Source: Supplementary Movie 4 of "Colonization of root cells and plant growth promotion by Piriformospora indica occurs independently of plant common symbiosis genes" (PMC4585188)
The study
The authors ask whether the plant genes needed for arbuscular mycorrhiza, or their Arabidopsis homologs, matter when P. indica colonizes roots. They compare wild-type and mutant plants of Lotus japonicus and Arabidopsis thaliana.

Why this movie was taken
Time-lapse imaging with a membrane stain was used to judge the state of root cells in contact with the fungus. This is a root of the A. thaliana mutant pollux, which lacks a homolog of a nuclear-envelope cation channel gene, inoculated with P. indica spores; roots for this kind of imaging were taken at 4 days. Confocal, single panel. Red: FM4-64, a lipophilic membrane stain. Green: WGA-AF488, which labels fungal cell walls; hyphae inside root cells may be unstained. Grey appears to be transmitted light. White arrowheads mark unstained intracellular hyphae. 12 frames; interval and scale are not given for this movie.

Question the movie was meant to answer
What does the FM4-64-stained material do over time in root cells with and without hyphae in this mutant?

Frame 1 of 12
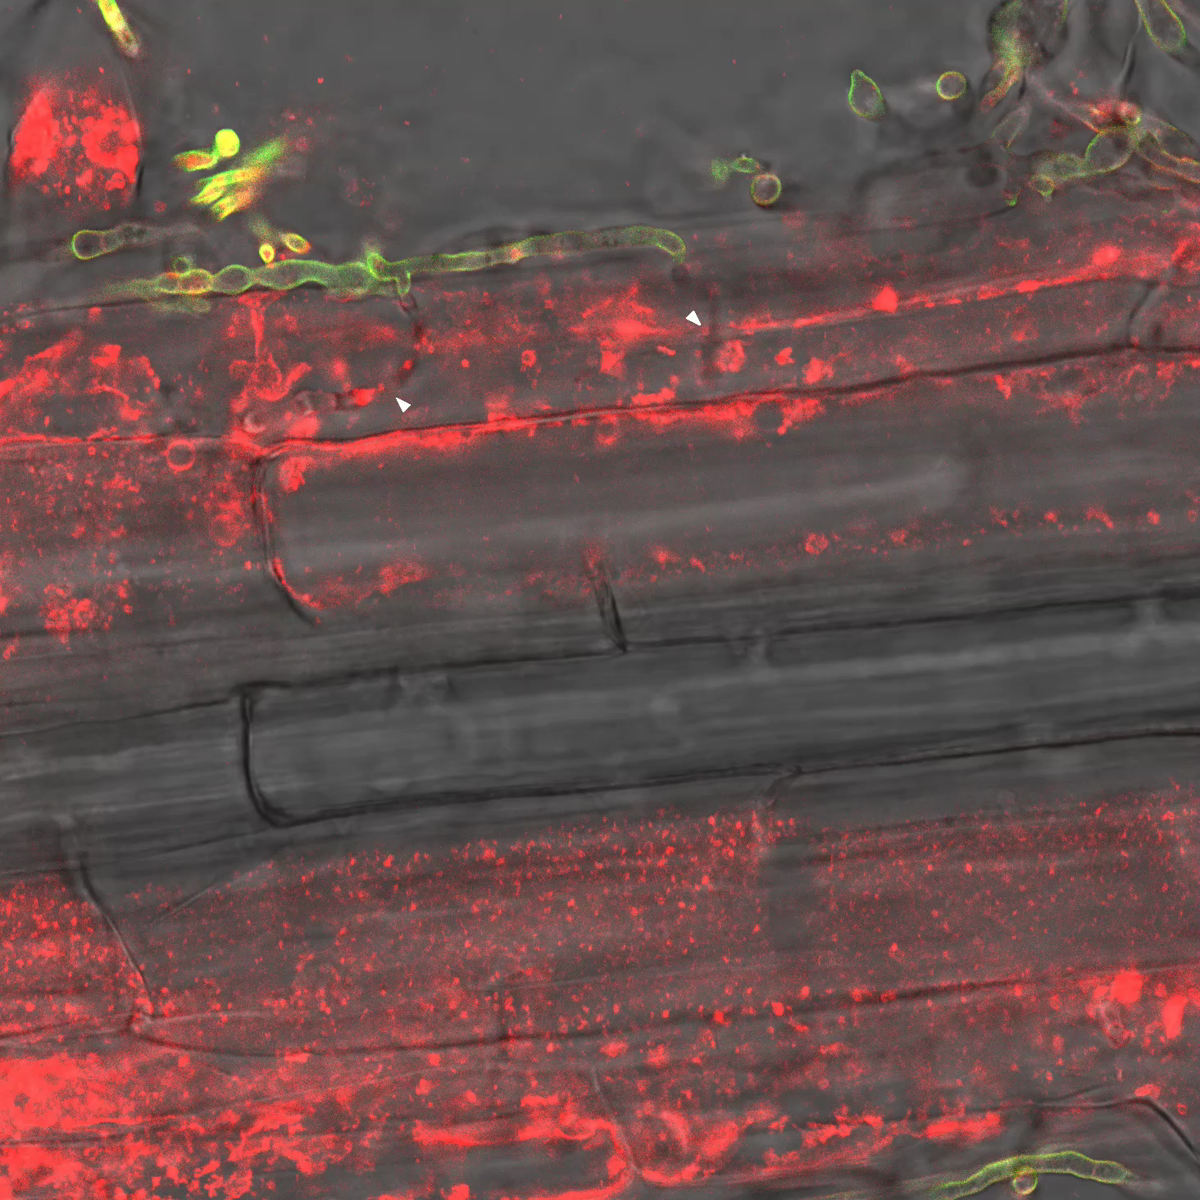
The outer cells of a *pollux* root are hosting *P. indica*. Beaded hyphae run along the root surface, with rounded to pear-shaped, probably spore-derived cells nearby, and their chitin-rich walls bind WGA. At one entry site the label stops where the hypha passes into a root cell and curves on as an unstained tube (left arrowhead); a second unstained hypha (right arrowhead) enters the same outer layer, probably from the same surface hypha. In barley, intracellular hyphae that escape WGA lie in living cells, which was taken to mean that host membrane still wraps them (PMC3192844). Loss of label therefore need not mean a change in the fungal wall, and hints at a biotrophic stage.

In living plant cells, FM4-64 enters the plasma membrane, is taken up by endocytosis, and passes through endosomes toward the tonoplast; actin-myosin streaming keeps these compartments moving. In dead cells, membranes break down and directed motion stops. The movie can therefore test whether invaded cells stay alive without POLLUX, whose legume counterpart supports symbiotic nuclear calcium signalling (PMC6697748).

Now, the invaded layer holds coarse clumps, strands and ring-like vesicles, some beside the hypha, together with smaller spots. Cells on the far side of the section carry mostly fine, scattered puncta, although clumps also occur there away from any marked hypha. Deeper cells are almost unstained, from poor dye access or because they have lost their cytoplasm. Clumping could mean cytoplasmic rearrangement or collapse; only movement will help separate them.

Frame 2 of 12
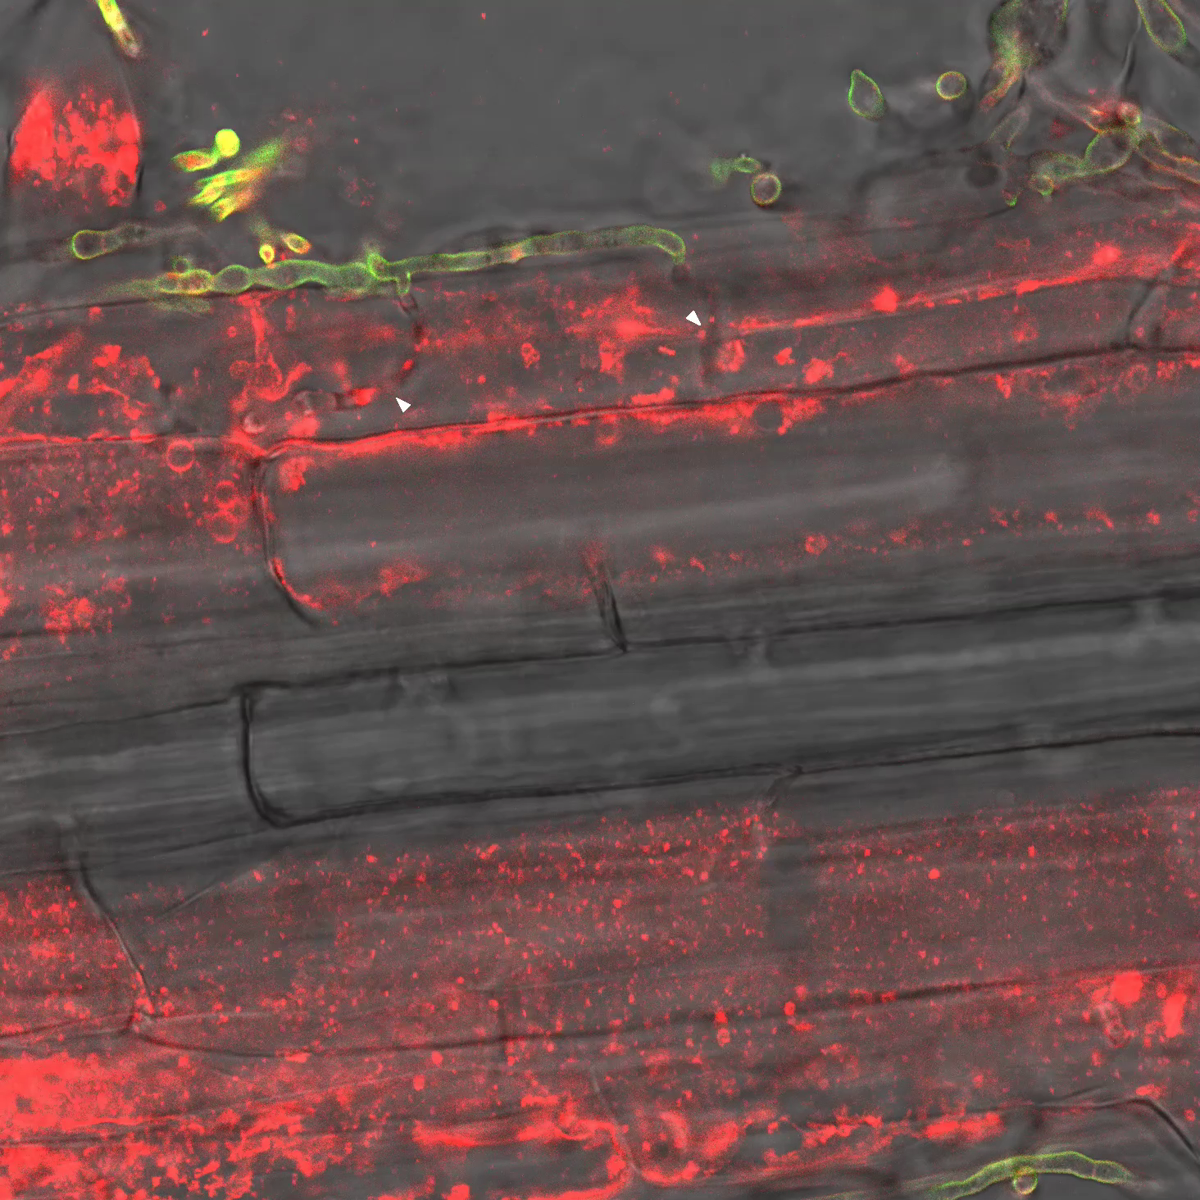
Membrane compartments are moving on both sides of the root, including the layer that contains the hyphae. In the far-side cells the fine FM4-64 puncta have rearranged, with many spots gone from their old places and others in new ones, although the cell walls beside them have not moved. This fits endosomes and other small organelles carried by actin-myosin streaming, so these cells are probably alive. Between the two marked hyphae, a ring-like vesicle and the small bodies attached to it are arranged differently, a compact spot has gone from its place while another lies closer to the inner wall, and a small body has appeared beside the right hypha. The stained contents of the protruding surface cell, perhaps a root hair, have rearranged too.

The large clumps around both hyphae, the strand below the surface hypha and the material on the inner wall keep their shapes and positions. The invaded cell thus combines moving vesicles with stationary masses, which argues against complete arrest; the masses may be anchored or simply too bulky to be carried. A single step cannot show direction, so Brownian jitter or a slight focus change is not excluded. The hyphae show no clear growth.

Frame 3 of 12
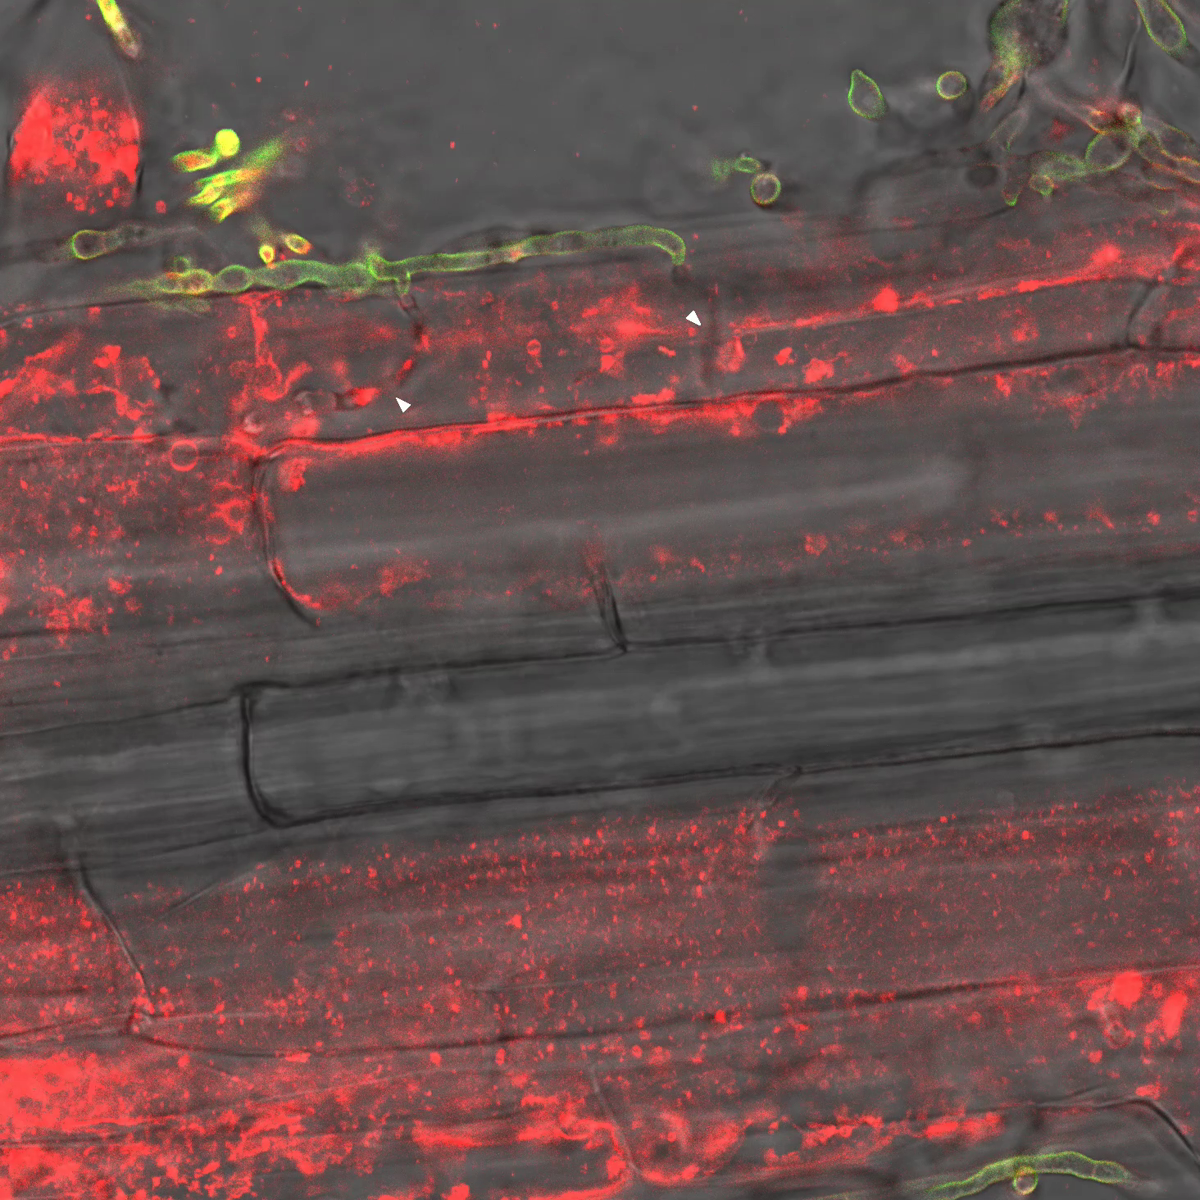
Cells on both sides of the root keep remodelling their membrane compartments. Far-side FM4-64 puncta are redistributed a second time while the cross walls beside them stay put, and of the larger bodies along the lengthwise wall only the brightest keeps its place. Repetition makes a one-off focus change less likely and strengthens the case for living, streaming cytoplasm, although individual puncta cannot be tracked at this interval.

In the invaded layer, two elongated bodies now lie near the left hypha where there were none, fresh small spots are scattered toward the inner wall, and the ring-like vesicle has changed outline. About half of the spots between the hyphae are no longer where they were. The large clumps and the inner-wall material hold their places around both hyphae, so small vesicles move past a stable framework. In the neighbouring cell just beneath, where no hypha is marked, puncta have also redistributed and a group of rings has given way to a branched profile, through deformation or a change of depth. Transport in a living cell explains this mixture most simply, but passive drift cannot be excluded. Neither hypha visibly advances.

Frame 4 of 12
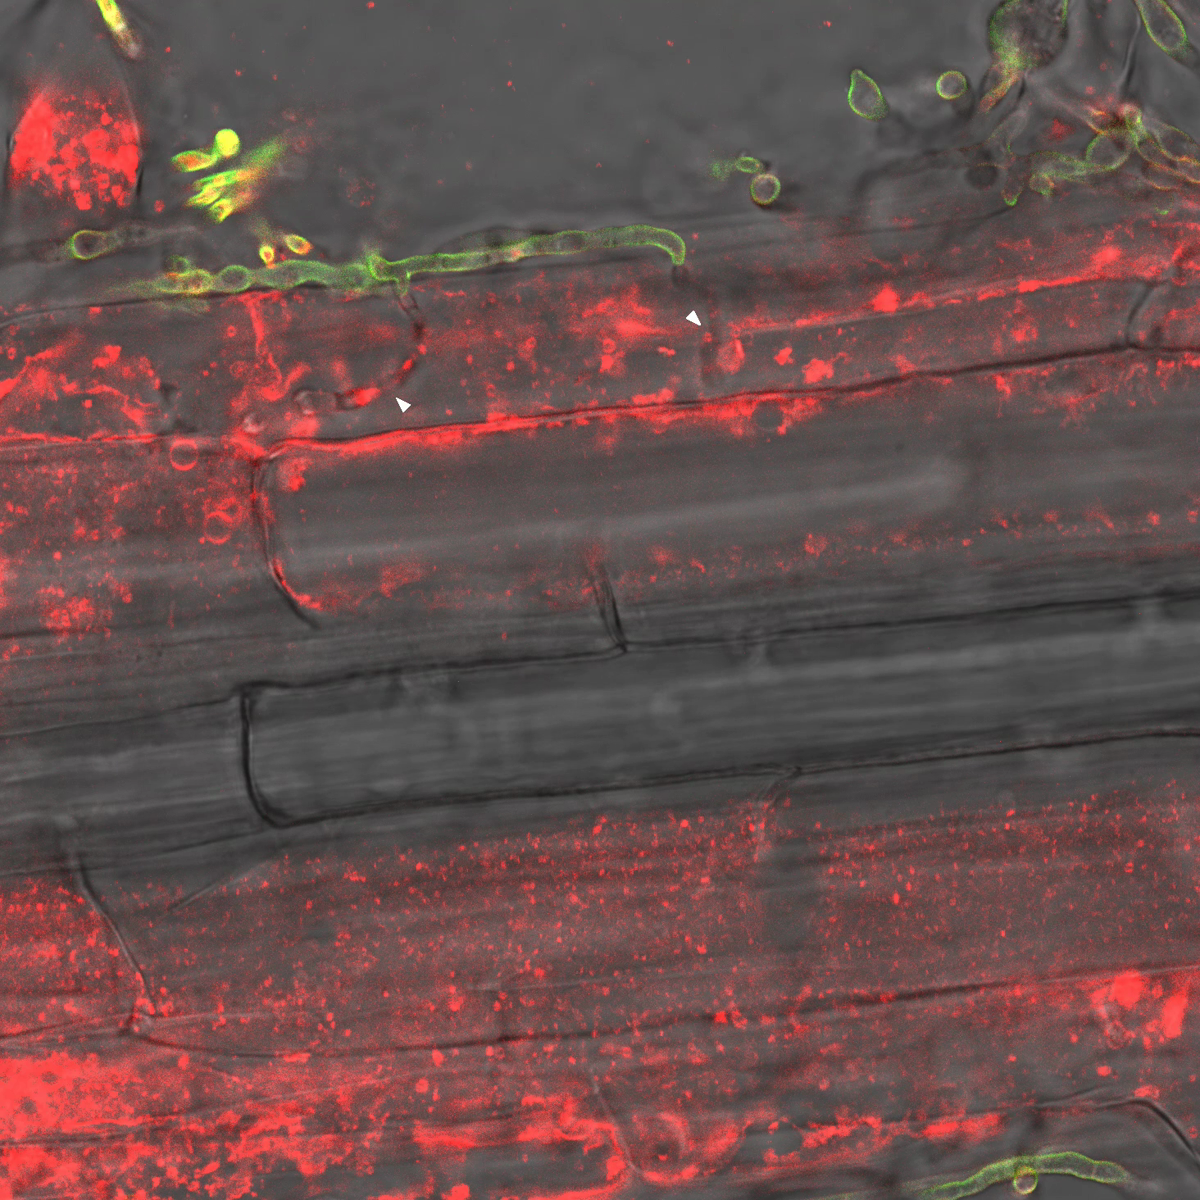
The invaded cell exchanges its small membrane bodies again, so they are changing place and not only wobbling. Between the hyphae the ring-like vesicle has become a diffuse patch, the two elongated bodies have gone, and compact spots lie at new sites, one of them near the left arrowhead. Fewer than half of the spots there keep their site, close to the turnover of far-side puncta, which again redistribute between fixed walls. Loss of one ring could be a move out of the optical section, but the simultaneous arrival of other bodies points to traffic through the cell.

In the neighbouring cell just beneath, the branched FM4-64 profile has resolved into a clear ring with a smaller one beside it, as tumbling or a change of depth would also produce, while the fine puncta around it have moved.

The larger framework is unchanged: the strand beneath the surface hypha, the inner-wall material and the sphere beside the right hypha stay put, and neither hypha visibly advances. The contents of the protruding surface cell have regrouped. The sharper contrast is therefore between small mobile vesicles and fixed masses within the invaded layer itself.

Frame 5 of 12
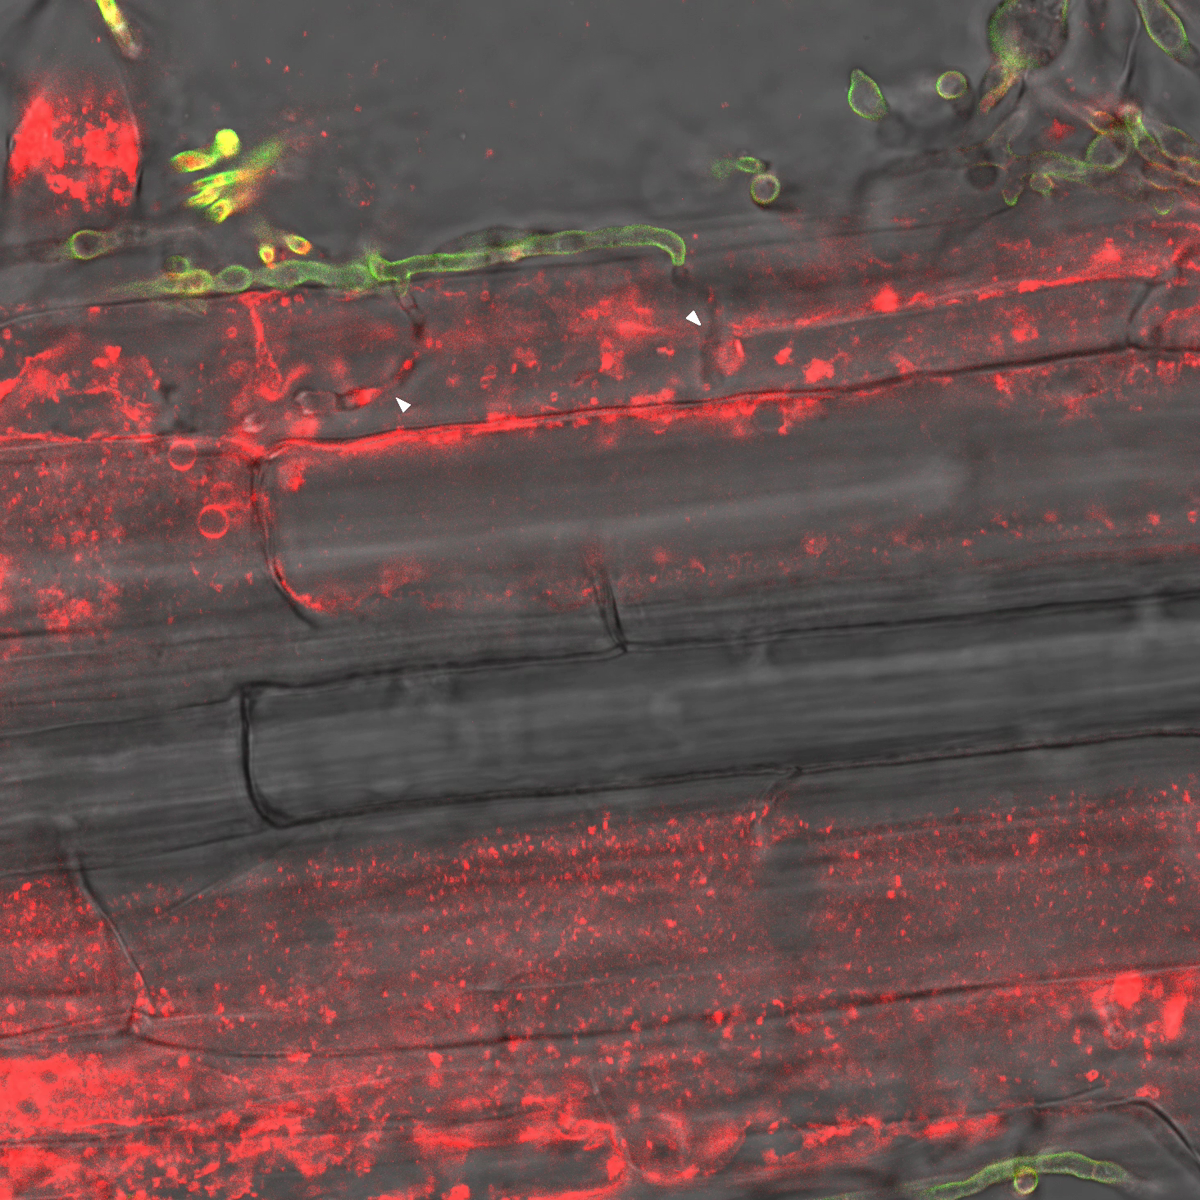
Small membrane compartments stay in motion both in the far-side cells and between the hyphae, while the coarse framework of the invaded layer stays put. Far-side FM4-64 puncta have taken up another new arrangement, for the fourth interval running; along the lengthwise wall the brightest body holds its place while others around it have changed. In the invaded cell a small ring and a compact body now lie close to the inner wall, other ring-like and elongated bodies lie nearer the left hypha, and a compact body has appeared beside the tip of the right hypha. Vesicles therefore reach the immediate surroundings of the fungus. This fits streaming cytoplasm in the invaded cell as well, though diffusion or changes of depth could contribute.

In the neighbouring cell beneath, the pair has resolved into one crisp, round ring with a fainter body above it. A vesicle turning or rising into the optical section explains this as well as separation or fusion would. The strand, wall-lining material and larger clumps remain fixed, and neither hypha visibly advances. Movement makes a living invaded cell likely, but viability is not tested directly.

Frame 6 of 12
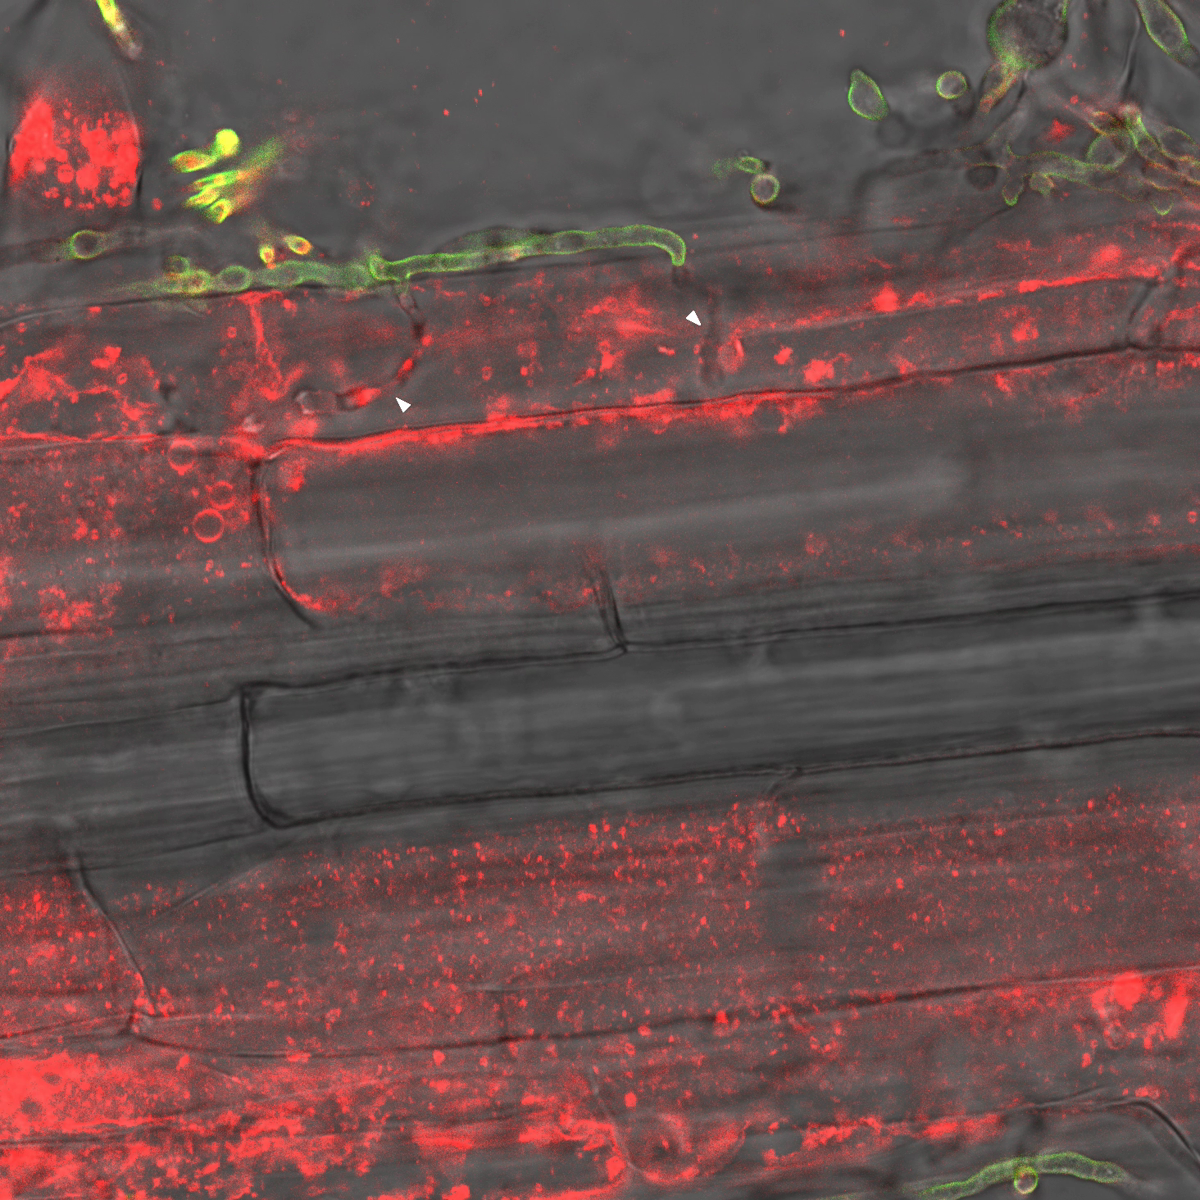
The far-side cells reshuffle their small membrane compartments for a fifth interval. Most FM4-64 puncta form a new pattern while the walls stay fixed, and they leave clear the same unstained patch beside a cross wall, so they move within a stable cell layout. That patch might be a nucleus or a cell end seen obliquely.

The invaded cell does the same on a coarser scale. Between the hyphae a small ring and a compact body occupy new sites, a body has arrived beside the largest clump, those last seen at the inner wall have gone, and a small ring lies against the right hypha. Sustained exchange fits living cytoplasm, but without tracks I cannot separate streaming from diffusion. The protruding surface cell also turns over much of the middle of its stained contents, with new round bodies toward its base.

In the unmarked cell beneath the invaded layer, the crisp ring has shifted only slightly and the fainter body above it is a small ring again, while puncta around them have moved.

Stained material along the left intracellular hypha looks slightly more continuous, which could be host membrane, fungal membrane or a small depth change. The strand, wall lining and large clumps remain fixed, and neither hypha visibly advances.

